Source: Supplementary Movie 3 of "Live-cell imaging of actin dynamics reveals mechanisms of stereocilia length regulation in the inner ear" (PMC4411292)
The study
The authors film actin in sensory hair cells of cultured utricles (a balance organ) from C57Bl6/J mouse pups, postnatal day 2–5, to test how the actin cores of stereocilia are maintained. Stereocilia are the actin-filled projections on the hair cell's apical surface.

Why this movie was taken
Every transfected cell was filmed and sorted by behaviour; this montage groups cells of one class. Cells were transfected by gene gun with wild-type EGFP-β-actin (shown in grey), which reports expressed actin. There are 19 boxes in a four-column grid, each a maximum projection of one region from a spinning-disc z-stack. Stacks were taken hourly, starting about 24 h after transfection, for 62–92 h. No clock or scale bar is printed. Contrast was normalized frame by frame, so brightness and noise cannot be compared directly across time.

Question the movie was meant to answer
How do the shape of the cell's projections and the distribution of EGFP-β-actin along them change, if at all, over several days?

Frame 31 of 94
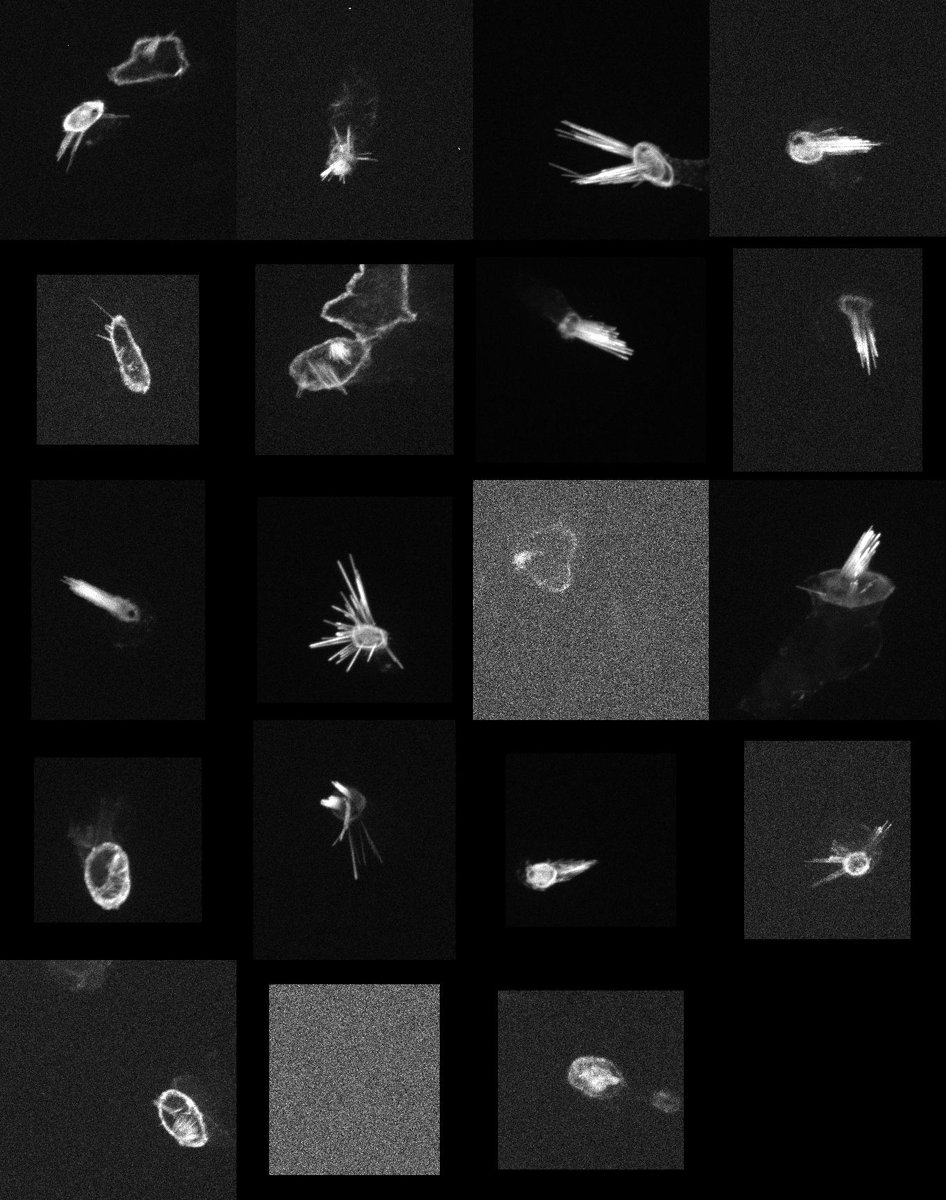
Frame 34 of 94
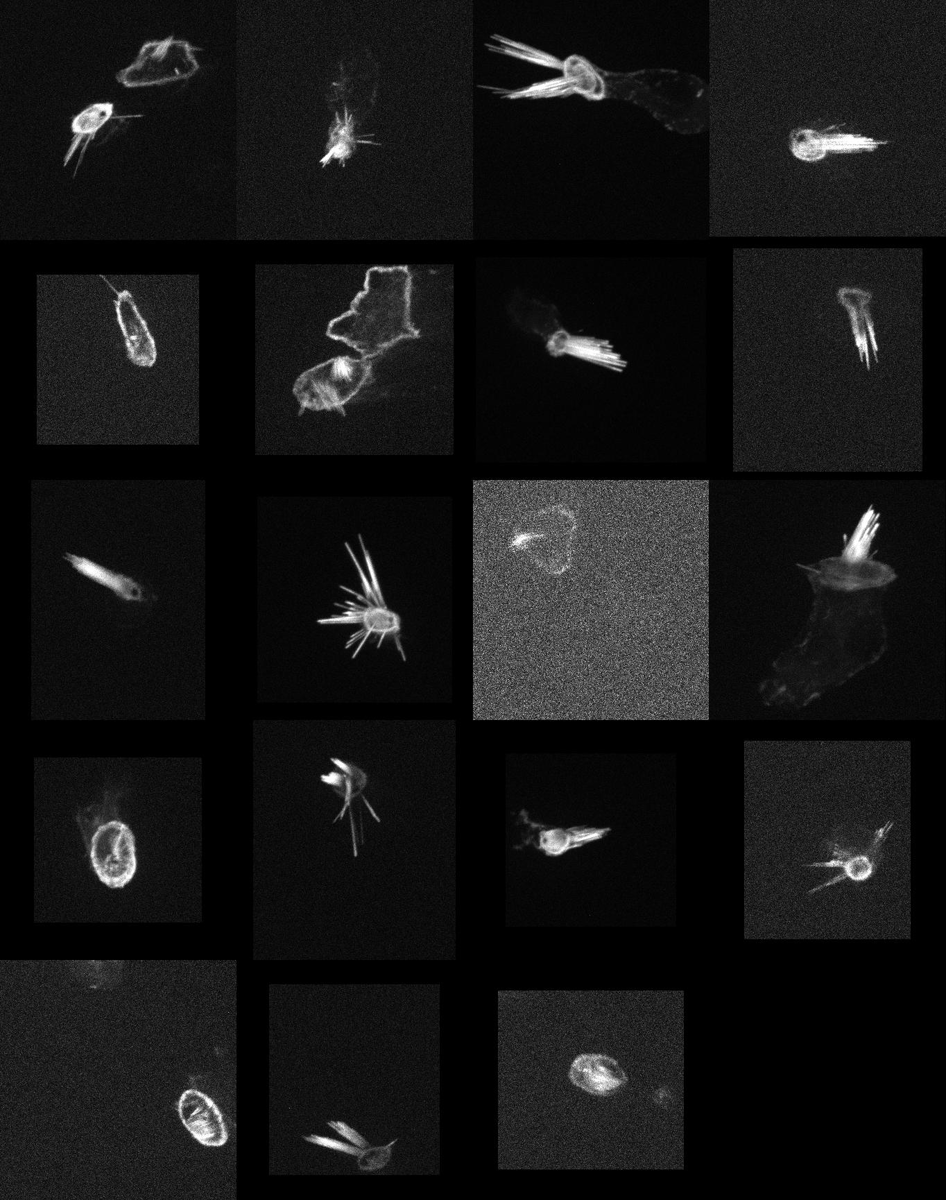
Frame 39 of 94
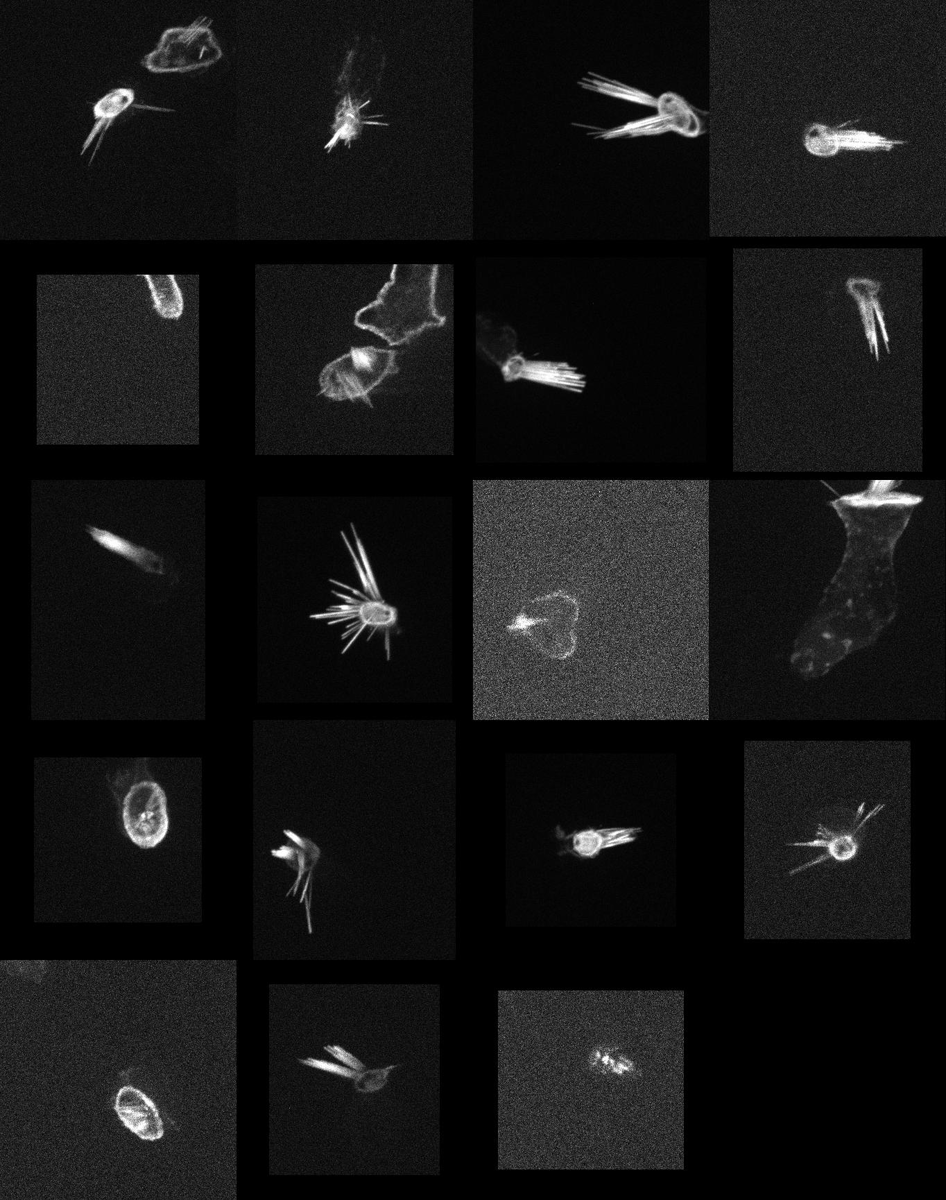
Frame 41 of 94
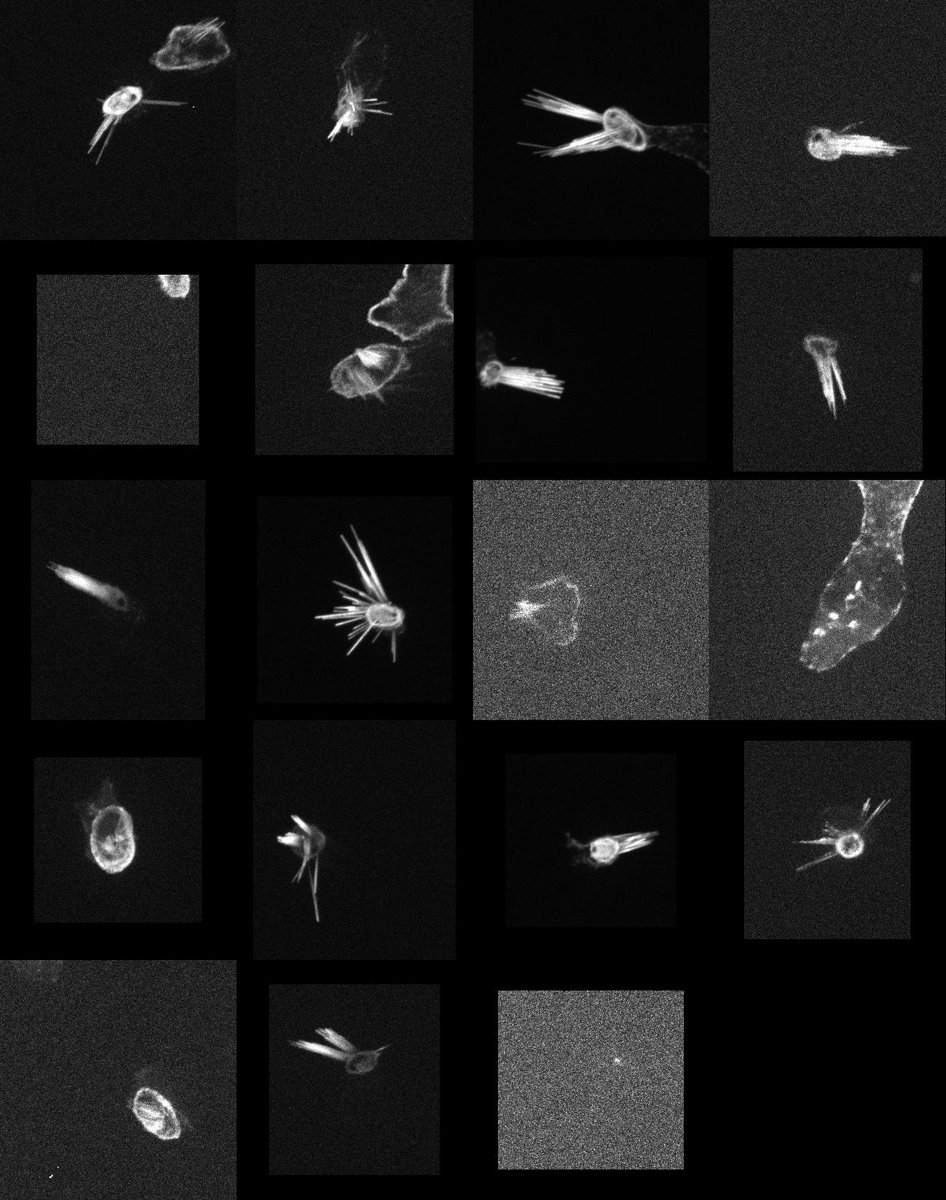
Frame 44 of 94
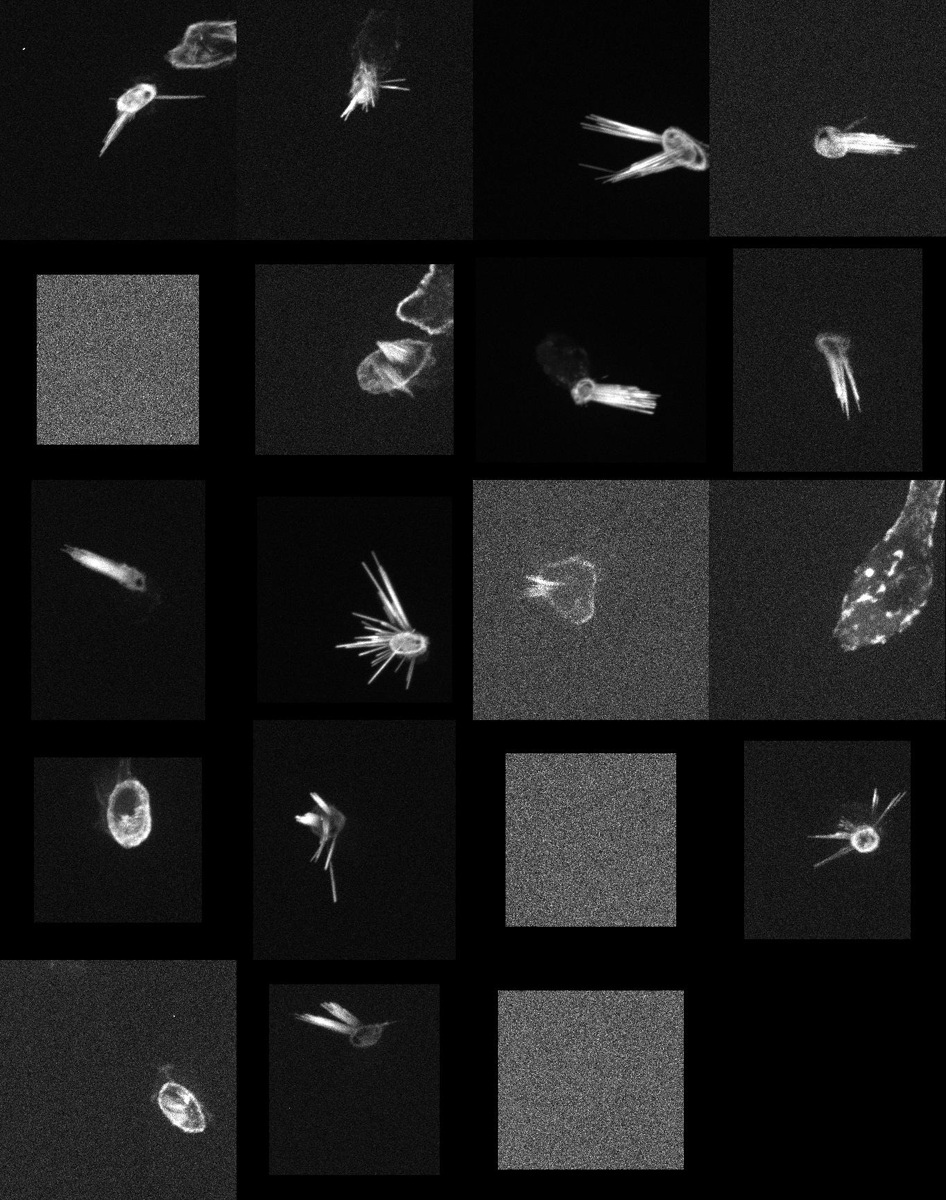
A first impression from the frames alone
A distally bright shaft group becomes more evenly labelled along its length. Seen: at about 29-41 one group shows a bright outer segment separated from the apical ring by a dimmer stretch. By 46-53 the shafts look more uniform. Brightness comparison within a frame survives the frame-by-frame normalization. The summary estimated about threefold distal enrichment at 30 h. Inference: this is the best candidate here for label entering at tips and later filling the base, by treadmilling or by addition of filaments along the shaft. It could also be a change in angle, or a process from elsewhere overlapping the cell.

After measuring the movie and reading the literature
Bright actin zone spreads down a bundle spike
In one young balance-organ hair cell, one bar (a spike or, quite possibly, a tight clump of spikes) labelled brightly near its tip had that bright zone extend steadily toward the cell over about a day while the tip moved little; whether this happens inside a single spike, and how, is untested.

What this movie cannot settle comes first: it has no 3D stack, no core marker and no photoconversion, so neither single-shaft behaviour nor mechanism can be tested. A transverse-profile test of overlap came out partly against a single shaft.

The first reader saw a distally bright shaft group become evenly labelled by frames 46-53. The change is slower and belongs to one component. At 29-36 the group is several overlapping stereocilia, which then fan apart into a short bright bar, a longer pair and thin neighbours. Separation accounts for some of the apparent evening-out. At 46-53 the bar's mid-shaft is still only about 0.35-0.39 of its distal signal, up from 0.20-0.23 at 38-42; it approaches 0.8 at 60-63.

Along its own axis, the bar's bright zone grows from 9.5 to 25 pixels between frames 37 and 63. Its basal edge approaches the cell at 0.474 +/- 0.013 pixels per hour; the tip moves little and stops after frame 50. Every threshold gives the same direction, though one is weak at 37-45. Tilt alone would move tip and edge together, so it is an unlikely sole cause but can bias the rate.

The count is 1 of 6 structures measured. In the same cell, the long pair is non-monotonic and the two left shafts show no such spread. In a Movie 1 cell, a rod's basal edge moves outward and a capsule's stays still. The bar's basal front is 5-6 pixels wide against 2.5-4.25 farther out, and is double-peaked in 4-5 of 6 frames at 46-51. A clump whose shorter members brighten later could therefore mimic basal spread; I give that about 0.3.

I put real basal spread within individual shafts at about 0.55. If so, peripheral addition around a stable core is favoured only by literature: a 2025 study of cochlear hair cells saw tip-then-shaft labelling as a ring around an old core. The source paper reports immobile photoconverted marks (Fig 5) and no shaft gradient (Fig 2), but admits rare treadmill-like stereocilia. Figure 6 concerns fixed tissue.

What remains new is small: an hourly rate for one bar, in one cell filed among nascent bundles that the paper describes as uniformly labelled. The unprojected stack would say first whether the bar is one stereocilium; a photoconverted stripe would then separate filament movement from new filaments.

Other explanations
(1) Clump of stereocilia of unequal height, shorter ones brightening or sliding in, with no basal spread in any one shaft: ~0.3. For: front 5-6 px wide versus 2.5-4.25 px farther out; two peaks in 4-5 of 6 frames at 46-51; Y-shaped base. Against: edge advances at the same rate after 52, when the short neighbour is separate and the profile is single-peaked in nearly all frames; but merged shafts below resolution would also be single-peaked.
(2) Treadmilling, ~0.1 overall. For: near-fixed tip and approaching edge match the Fig 5a sketch. Against: Fig 5c,d marks do not move, Fig 2b has no gradient, 5 of 6 structures do not show it, and the 2025 study finds the core unreplaced. Not separable here from peripheral addition.
(3) Tilt as sole cause, ~0.07. For: bar A swings ~30 deg; B's tip goes 58 -> 68.5 -> 62 px, so projection does change. Against: tilt of a rigid pattern moves tip and edge the same way; ~0.56 foreshortening plus near doubling of length would be needed. It can still bias the rate.
(4) Display scaling as sole cause: ~0.03; within-frame ratios, ring-relative signal and many thresholds agree. Uniform brightening of a graded profile could contribute to fixed-threshold slopes.
(5) Process from another cell: <0.03.

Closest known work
Nearest: PMC12215623 (opened), Nat Commun 2025: live EGFP-actin in P6 cochlear inner hair cells at 2, 4, 18 h, tip first then along the shaft as a peripheral ring. Same: order of labelling in maturing bundles. Differs: cell type, hours not days, core resolved. Also PMC4411292 (source, opened): rare treadmill-like stereocilia in Movie 1. Left as new: only an hourly rate for one bar in one utricular cell filed as nascent. PMC4523390 was unavailable; PMC11643313, the preprint, was not opened; Rzadzinska 2004 known only through these papers.

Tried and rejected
Axis tracking in a check locked onto the ring in many frames; discarded and redone. Frames 24-36 unusable for single-shaft kinetics: A and B tracks fall on the same pixels. Shaft B failed as a second case. Left shafts failed as further cases. Movie 1 rod and capsule went the other way or stayed put. Transverse profiles run to test overlap came out partly against a single shaft. Bar width near the tip (about 3-4 px) shows no widening but is at the resolution limit, so does not support or exclude peripheral addition. Movie 1 r1c4 and r5c4 were not quantified: centring jumped or bundles overlapped.

